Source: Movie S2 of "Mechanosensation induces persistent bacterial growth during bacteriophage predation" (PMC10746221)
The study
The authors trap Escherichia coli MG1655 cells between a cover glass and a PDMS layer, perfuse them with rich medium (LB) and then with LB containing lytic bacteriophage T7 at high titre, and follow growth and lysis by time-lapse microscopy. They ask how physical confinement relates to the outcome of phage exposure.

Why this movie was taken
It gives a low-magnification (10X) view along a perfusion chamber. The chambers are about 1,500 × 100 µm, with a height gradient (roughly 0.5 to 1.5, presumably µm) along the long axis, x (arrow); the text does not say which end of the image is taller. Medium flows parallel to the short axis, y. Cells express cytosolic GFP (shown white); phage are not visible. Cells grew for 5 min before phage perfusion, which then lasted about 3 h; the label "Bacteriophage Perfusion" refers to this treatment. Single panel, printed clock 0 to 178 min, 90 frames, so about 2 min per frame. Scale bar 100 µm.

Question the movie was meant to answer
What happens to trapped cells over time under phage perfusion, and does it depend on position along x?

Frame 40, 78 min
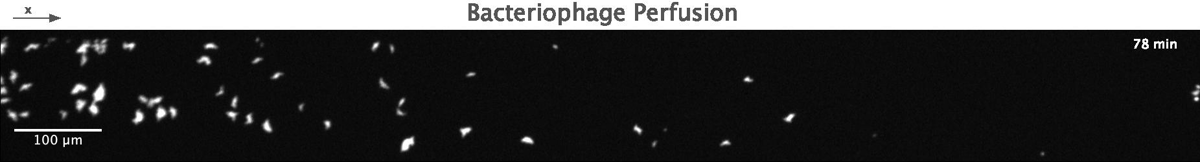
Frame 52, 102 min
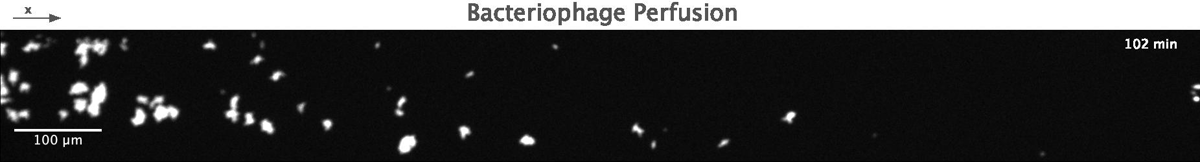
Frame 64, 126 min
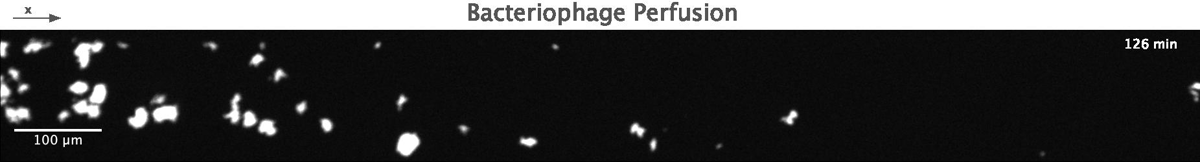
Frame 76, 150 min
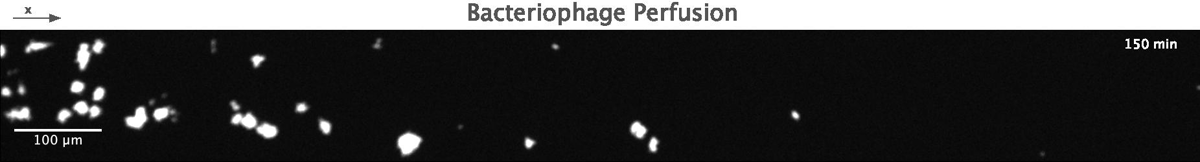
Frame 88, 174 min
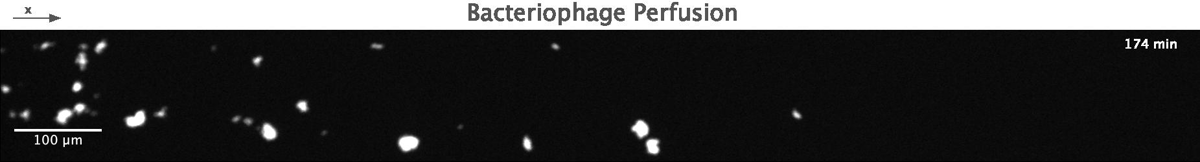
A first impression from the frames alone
Survivors compact into smooth, saturated bodies before attrition: growth may lift the roof and end protection. Until about 106-110 min low-x bodies are lobed and irregular with dimmer fringes. By 116-126 min several have compact, smooth outlines, and shrinkage follows from about 130 min. Low-x cells were the dim ones at 0 min, as expected of cells flattened under a low ceiling, yet later become saturated. That suggests more depth of cells or a higher GFP concentration. PDMS is elastic and growing bacteria push on their surroundings, so colonies may lift the ceiling locally, stack up and open surface to phage. The order of events is visible; the roof lifting is a hypothesis. Saturation and loss of fringe members could also make outlines look smoother.

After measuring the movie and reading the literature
Some surviving colonies round up, then many shrink
About half of the bacterial colonies that survive a virus attack in the shallow part of a chamber get smoother outlines as they grow, and many colonies later shrink, but flat growth is enough to explain the smoothing and the movie cannot show whether the roof lifts.

What cannot be tested comes first: this 10X movie shows neither roof height nor the number of cell layers, and colony centres are clipped. The roof-lifting part is therefore a hypothesis without a direct test here.

What is seen is growth, partial smoothing and later shrinkage. After the first wave of lysis, surviving colonies at the shallow end expand and fuse. Saturated pixels, scale bar excluded, rise from 207 at 80 min to 1,717 at 128 min and fall to 587 by 178 min. Comparing 100-110 with 116-126 min, 7 of 15 measurable low-x bodies become smoother, 2 rougher and 6 little changed (p 0.03, uncorrected). The complex containing the tall body is among the 7; the upper-edge bodies at x~82 and x~256 are not.

The proposed sequence is weak. Area peaks of 26 bodies spread from 76 to 178 min, and 5 never fell to half. Six of 7 smoothed bodies peaked at 112-150 min, but so did 5 of 8 that had not smoothed.

Smoothing does not require a vertical event. Enlarging each outline in the plane to its later area and blurring it predicts at least as much smoothing as seen; only 1 of 15 bodies exceeded that prediction by 0.03. In that one, the fused x~160 group, fusion and loss of dim fringe members are visible. Dim cells becoming saturated does not require depth either: single cells are diluted by blur, and I infer that a packed layer of the same cells would exceed the display ceiling. Edge brightness before the area peak rose by more than a quarter in 0 of 16 low-x bodies, although simulation shows that a doubling there would register.

Several results go the other way. Area growth slows in 11 of 17 low-x bodies, as it does when E. coli forms a second layer under agarose (PMC4208374), though edge lysis does the same. A central dome would barely change the edge measure. In Movie S1 the core fades first in the second decline, in one colony with per-frame scaling. That movie keeps distinct cell outlines through regrowth.

The source paper already reports growth and renewed lysis (Fig. 1C; Fig. S1A by legend, panel not viewable) and attributes persistence to compression-induced capsule. It does not mention smoothing or roof displacement. What remains new is modest smoothing in about half of the low-x bodies, for which flat growth and fusion suffice. The cause of late loss is untested here; lapse of the authors' protection is the likeliest inference.

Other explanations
1. ROOF LIFTING AND STACKING ENDS PROTECTION (about 7%). For: 11 of 17 low-x bodies slow their area growth before peak, as E. coli does on forming a second layer under agarose (PMC4208374); PDMS 2.2 MPa and cells 20 MPa are given as similar order (PMC4471898). Against: edge brightness up >25% in 0 of 16; planar growth already gives enough smoothing; 8 of 15 low-x bodies did not smooth and most of those still peak in the same period. Edge lysis would also slow area growth. Decisive tests, height mapping and z-stacks, cannot be run. 2. DISPLAY GAIN OR CLIPPING as the whole cause (about 10%). Area-matched gain gives smoothing in 5 of 15, and observed minus gain is not significant (p 0.14). But flat edge brightness speaks against a real gain change, and clipping at 255 cannot move a contour drawn at 100; my first report gave this rival too much weight. 3. LOSS OF DIM FRINGE MEMBERS: visible above the x~160 group, 118-150 min; contributory. Total area above threshold barely changed there (517 to 519 px) while solidity rose, so growth alone is not its explanation. 4. HIGHER GFP PER VOLUME: unnecessary; PMC4471898 reports constant GFP density under compression. 5. SIZE-DEPENDENT LOSS: peak time and peak area correlate (rho 0.69, n=26), but later loss itself permits larger area. 6. FOCUS DRIFT OR SPLICING: no jump in frame differences after 40 min and a nearly constant edge profile at x~408; unlikely.

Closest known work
Nearest: PMC10746221 (source, opened): same colonies, rise and fall of area, capsule explanation. Left as new: only modest outline smoothing in 7 of 15 low-x bodies, which planar growth explains. PMC4208374 (opened by passages): E. coli colonies form a second layer under agarose, beginning near the centre, with a drop in area growth; closest to the roof hypothesis, but agarose and no phage. PMC4471898 (opened by passages): compressed E. coli become irregular pancakes at constant GFP density; pillars fix the height; no phage. PMC12528386 (opened by passages): confinement widens cells and activates Rcs; no phage timing. PMC7035299 (opened by passages): model of outer cells shielding a colony from phage; size protects. PMC8509860 (listed in a check, not opened): phenotypic phage resistance in structured environments.

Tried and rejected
My first conclusion, that smoothing was mainly a display artefact and absent as a group effect, was too strong: the paired window test finds 7 of 15 smoother, 2 rougher, p 0.03. The gain-and-clip simulation was downgraded because edge brightness is flat. Pooled medians mix merging and splitting bodies. Edge-fit absolute values depend on assumed blur and underestimate bright discs, so only within-body trends are used. One of 22 bodies over the whole chamber showed an edge rise >25% (x~1195: 189 to 271, at the image border). Two low-x bodies smoothed by at least 0.03 more than gain predicted, and one (x~160) by 0.03 more than planar growth. Movie S1 core fading: core/edge brightness falls from 2.33 at 630 min to 0.51 at 735, whereas in the first cycle it stayed at or above 1.6. Centre-first fading could be read in favour of doming, but it is one colony, with edge glow and display scaled per frame, so it is unused. Two scripts failed on indexing.

